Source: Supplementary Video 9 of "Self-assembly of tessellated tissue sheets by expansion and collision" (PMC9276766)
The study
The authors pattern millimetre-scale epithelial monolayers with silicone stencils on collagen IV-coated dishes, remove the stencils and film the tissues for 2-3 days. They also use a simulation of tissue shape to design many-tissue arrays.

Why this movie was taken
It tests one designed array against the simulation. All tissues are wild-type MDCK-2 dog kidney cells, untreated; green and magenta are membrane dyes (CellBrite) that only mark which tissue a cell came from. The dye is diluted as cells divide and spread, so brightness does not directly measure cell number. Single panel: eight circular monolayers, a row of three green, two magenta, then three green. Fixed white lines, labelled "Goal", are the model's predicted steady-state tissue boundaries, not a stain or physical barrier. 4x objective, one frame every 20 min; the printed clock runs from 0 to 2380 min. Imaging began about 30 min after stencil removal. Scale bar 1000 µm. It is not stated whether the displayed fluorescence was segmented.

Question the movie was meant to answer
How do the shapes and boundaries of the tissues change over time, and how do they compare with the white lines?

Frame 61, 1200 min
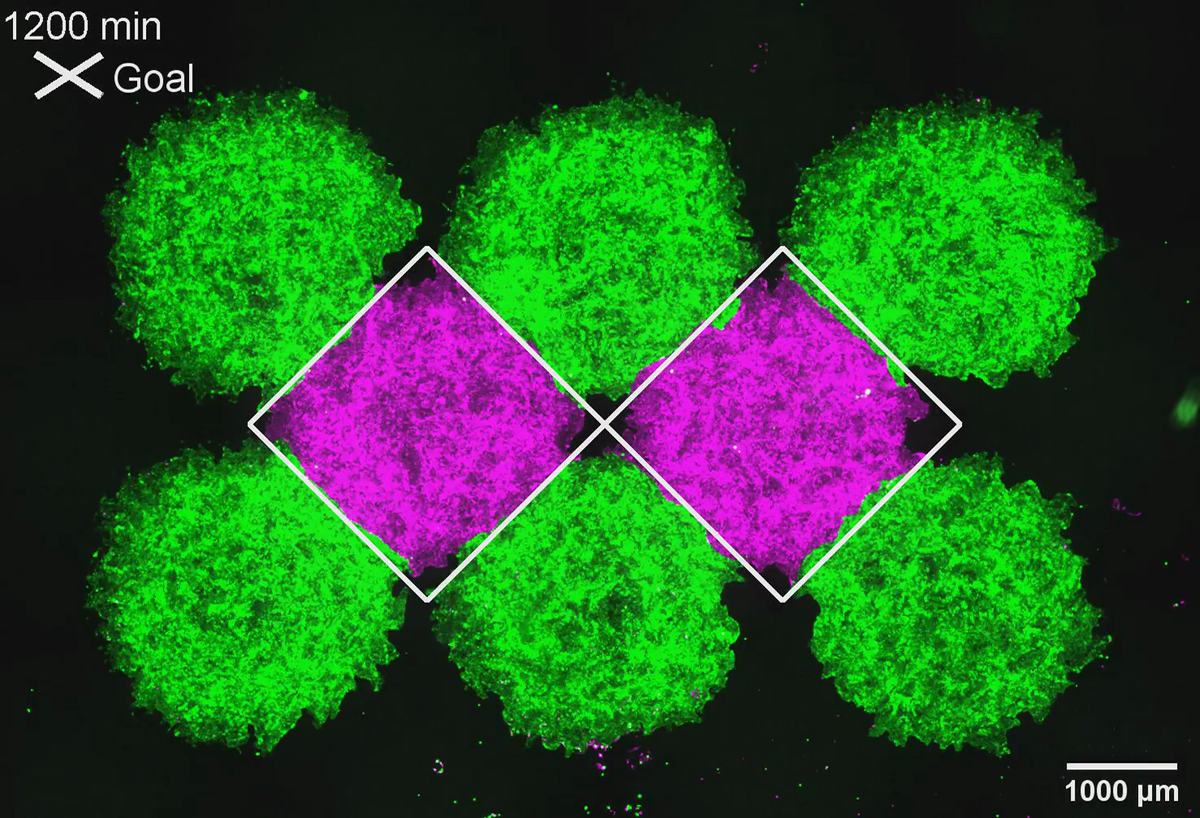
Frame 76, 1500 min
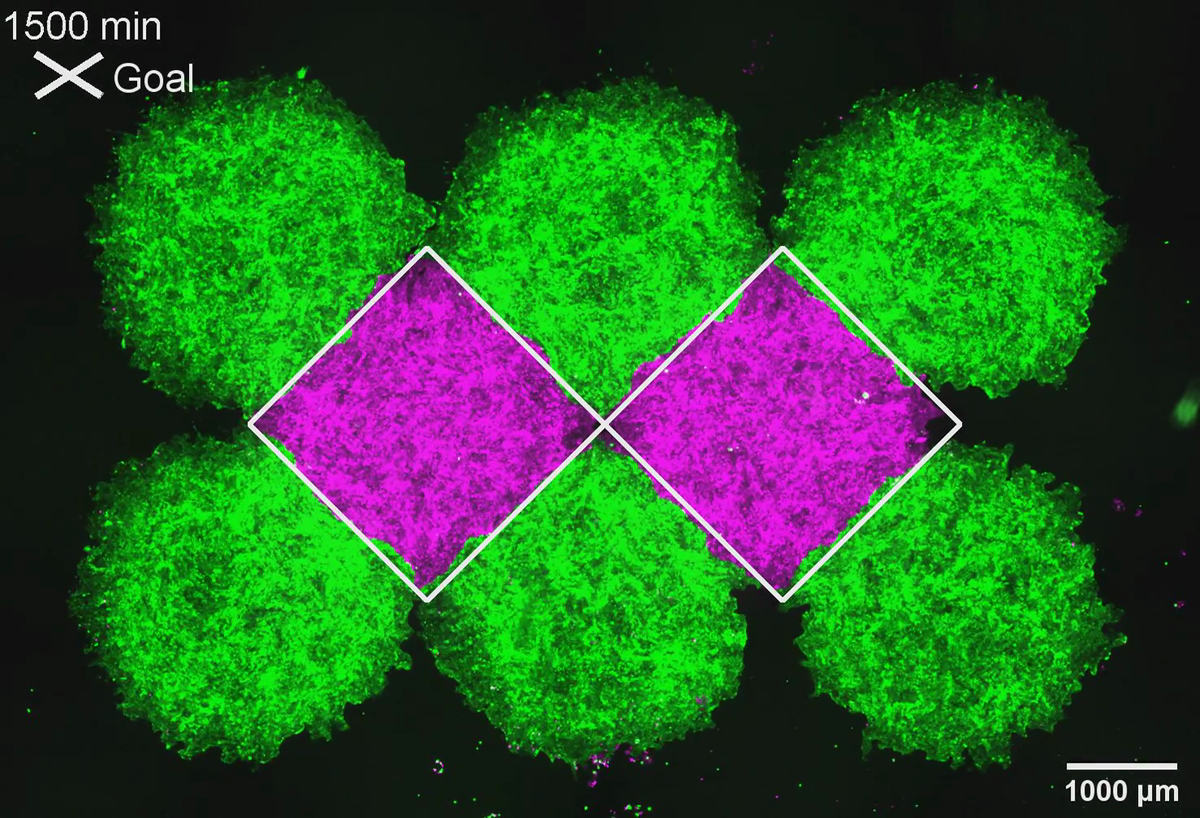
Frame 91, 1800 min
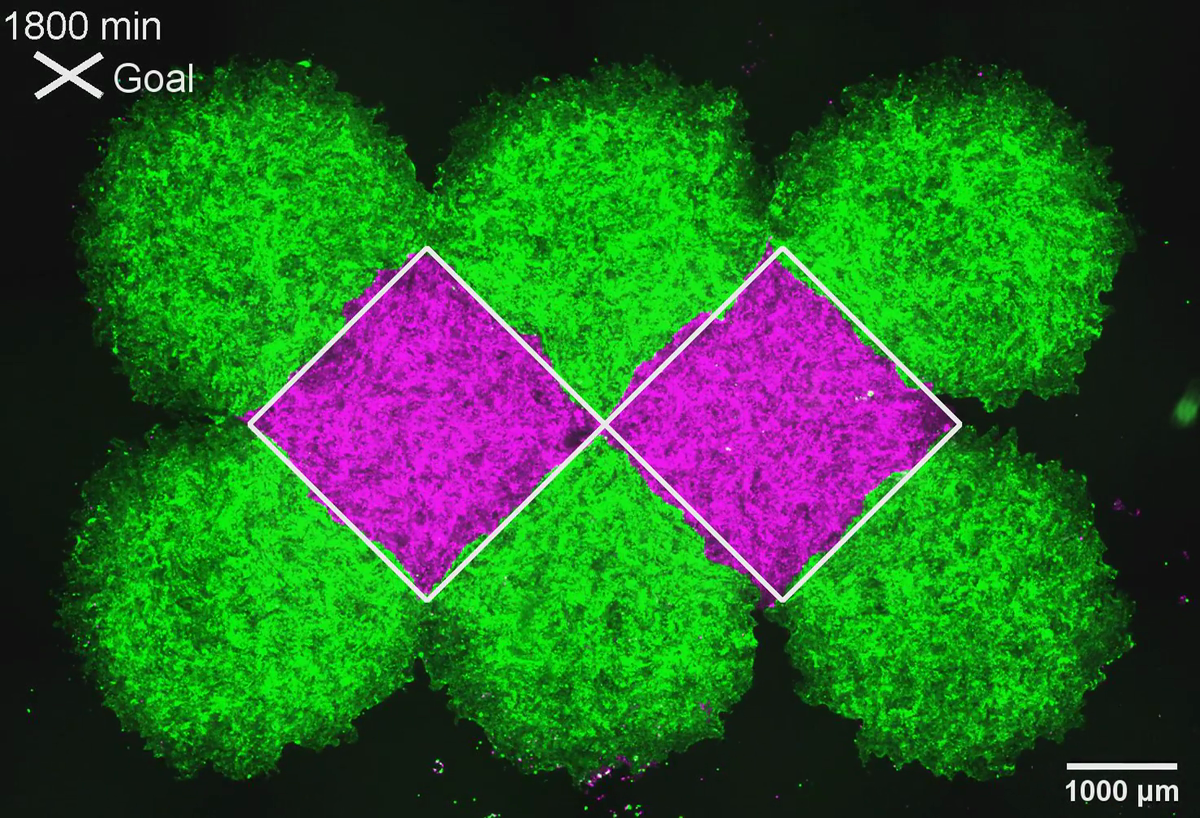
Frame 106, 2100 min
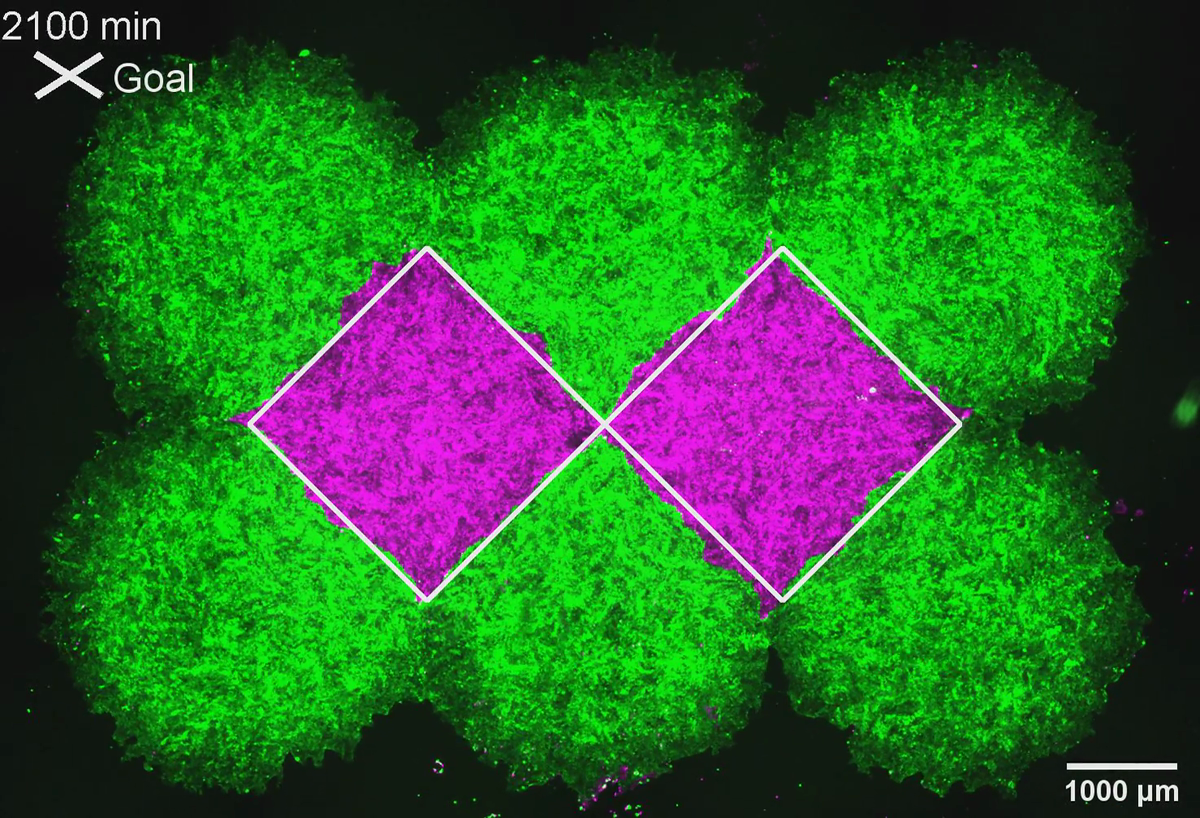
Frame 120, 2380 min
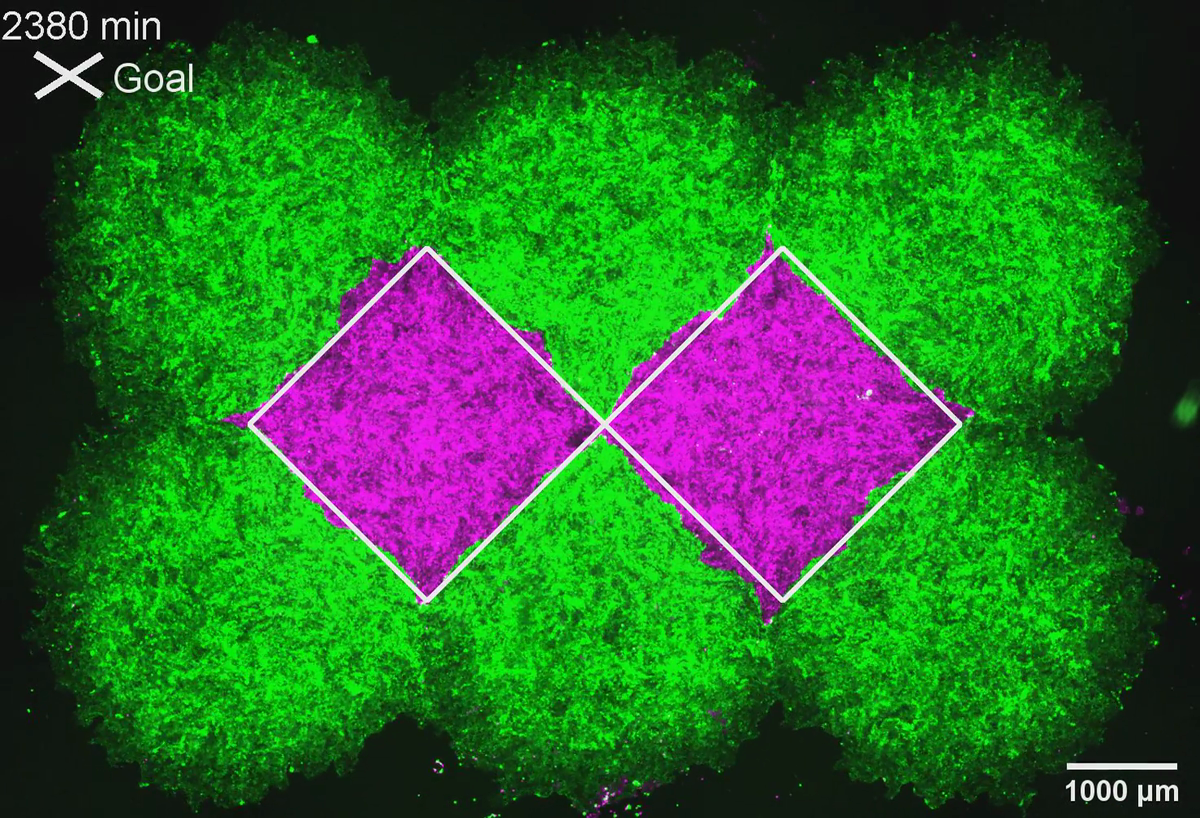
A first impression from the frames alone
Enclosed tissue keeps drawing out narrow tips along the seam between two outer sheets. Seen: middle tissue extends as pointed tips past the predicted corners. The left outer tip keeps lengthening after the two outer sheets have met ahead of it, while the diamond's flanks and interior are almost still (earlier notes: tip about 0.02 to 0.2 mm, interior drift about 3 µm/h at the end). Inference: the tip is not simply filling bare matrix. Outer cells streaming outward on both sides may drag the middle cells at a three-tissue junction, or an internal pressure may leak out there, because the young outer-outer seam is the least crowded path. Tip lengths differ between corners, so local flow or the timing of capping may matter. A steady-state shape model with contact arrest would not obviously produce growing tips.

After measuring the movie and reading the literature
Trapped cell sheet's tips stretch with neighbours' flow
At three of the six free corners of the middle cell sheets, a narrow tip kept lengthening for hours after the outer sheets had closed around it, moving at nearly the same speed as the outer cells beside it; the paper already describes such points as "escapes".

No perturbation or force measurement exists here, so cause is untested; what follows is motion only.

The tips are real. At three of six free corners, middle tissue reaches 0.21-0.24 mm beyond the predicted outline; the other three reach at most about 0.05 mm. At the left outer corner the outer sheets close ahead of the tip at frames 90-94, and pixels there become brighter than bare dish. The tip then gains another 0.11-0.13 mm in eight hours. The right top and right bottom tips each gain about 0.1 mm after enclosure. The right outer corner, sealed last, hardly grows.

Before sealing the three long tips advance at 19-28 µm/h; afterwards at 11-16 µm/h. Tip material then moves like outer cells beside it at all three: 13.6, 10.8 and 11.8 µm/h, against flank ranges of 9.9-13.2, 10.3-10.9 and 6.9-14.7. The diamond's centre is much slower, and flanking cells converge on the seam. The enclosed point is thus stretched between a slow centre and cells flowing toward the outer edge.

Two results go against a purely passive tip. At two of three tips the visible edge moves 2-4 µm/h faster than the flanking average, though this excess vanishes at the lowest threshold. Some nearby patches were slower than the edge. Pressure, crawling or cell intercalation may therefore add to the flow.

The paper's one capped close-up, Video 12, agrees: after the green sheets meet, a magenta thread gains 63 µm in 4.3 h, moving at 14 µm/h between green cells moving at 11-20 µm/h. Video 11 shows an open escape, and Videos 8 and 10 were not informative.

The phenomenon is the paper's "escape": inner tissue squeezing between two outer tissues with co-migration of all three, overshooting the model (Fig. 5, Supplementary Figs. 7-8). Boundaries are pinned in that model, which explains the failure. Fig. 3e shows this experiment's final tips. I did not find lengthening after sealing described; the authors say escape needs an open path, and the Video 12 legend allows very little necking once capped.

So this is a confirmed observation of a reported effect, with a small unreported addition: slow lengthening after capping, in four capped tips, probably by shared flow. Many capped junctions, with the outer edge halted in some, would test it.

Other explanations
1) Internal pressure or a weak seam pushes the tip out (about 15%). For: the tip edge exceeds flanking speed at 2 of 3 tips. Against: tip material does not clearly exceed it at any of 3, and tips slow on sealing. The authors dispute weak adhesion and pushing in their reply, by argument rather than force data.
2) Active crawling of tip cells between the sheets (about 8%). For: same edge excess; the paper finds faster cells in open escapes (Fig. 5g-h). Against: tip material matches flank speed after sealing.
3) Tip only fills bare matrix throughout (about 5%). True before sealing. Against afterwards: corridor intensity at 2 corners, and Video 12, where cells are resolved.
4) Drift, fading or threshold artefact (about 2%). Three tips move outward in three different directions; fading would shorten them.

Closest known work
PMC9276766 (opened; source, nearest): same cells, same tips, co-migration stated, overshoot measured. Left as new: lengthening after capping, measured at 3 tips here plus 1 in Video 12, and its match to flank speed. PMC10354467 (opened, passages only; models of the same experiments including the eight-circle array): a search for escape and tri-tissue found only the Escher simulation, so tips do not appear to be treated. Searches in checks found no other paper on three-tissue tips.

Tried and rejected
First tip detector was cut by the white line; replaced by detection outside the line. Drift check failed: blurred spot lacked texture, and the debris patch moved about 20 µm/h and is not fixed. Automatic tip tracking in Video 11 jumped to unrelated specks. The magenta patch at the right outer corner overlapped the static line and was discarded. My earlier statement that the tip "never overtakes" its neighbours was too strong: measured at matched positions, the tip edge outruns the flanking average at 2 of 3 corners, and the claim was narrowed.

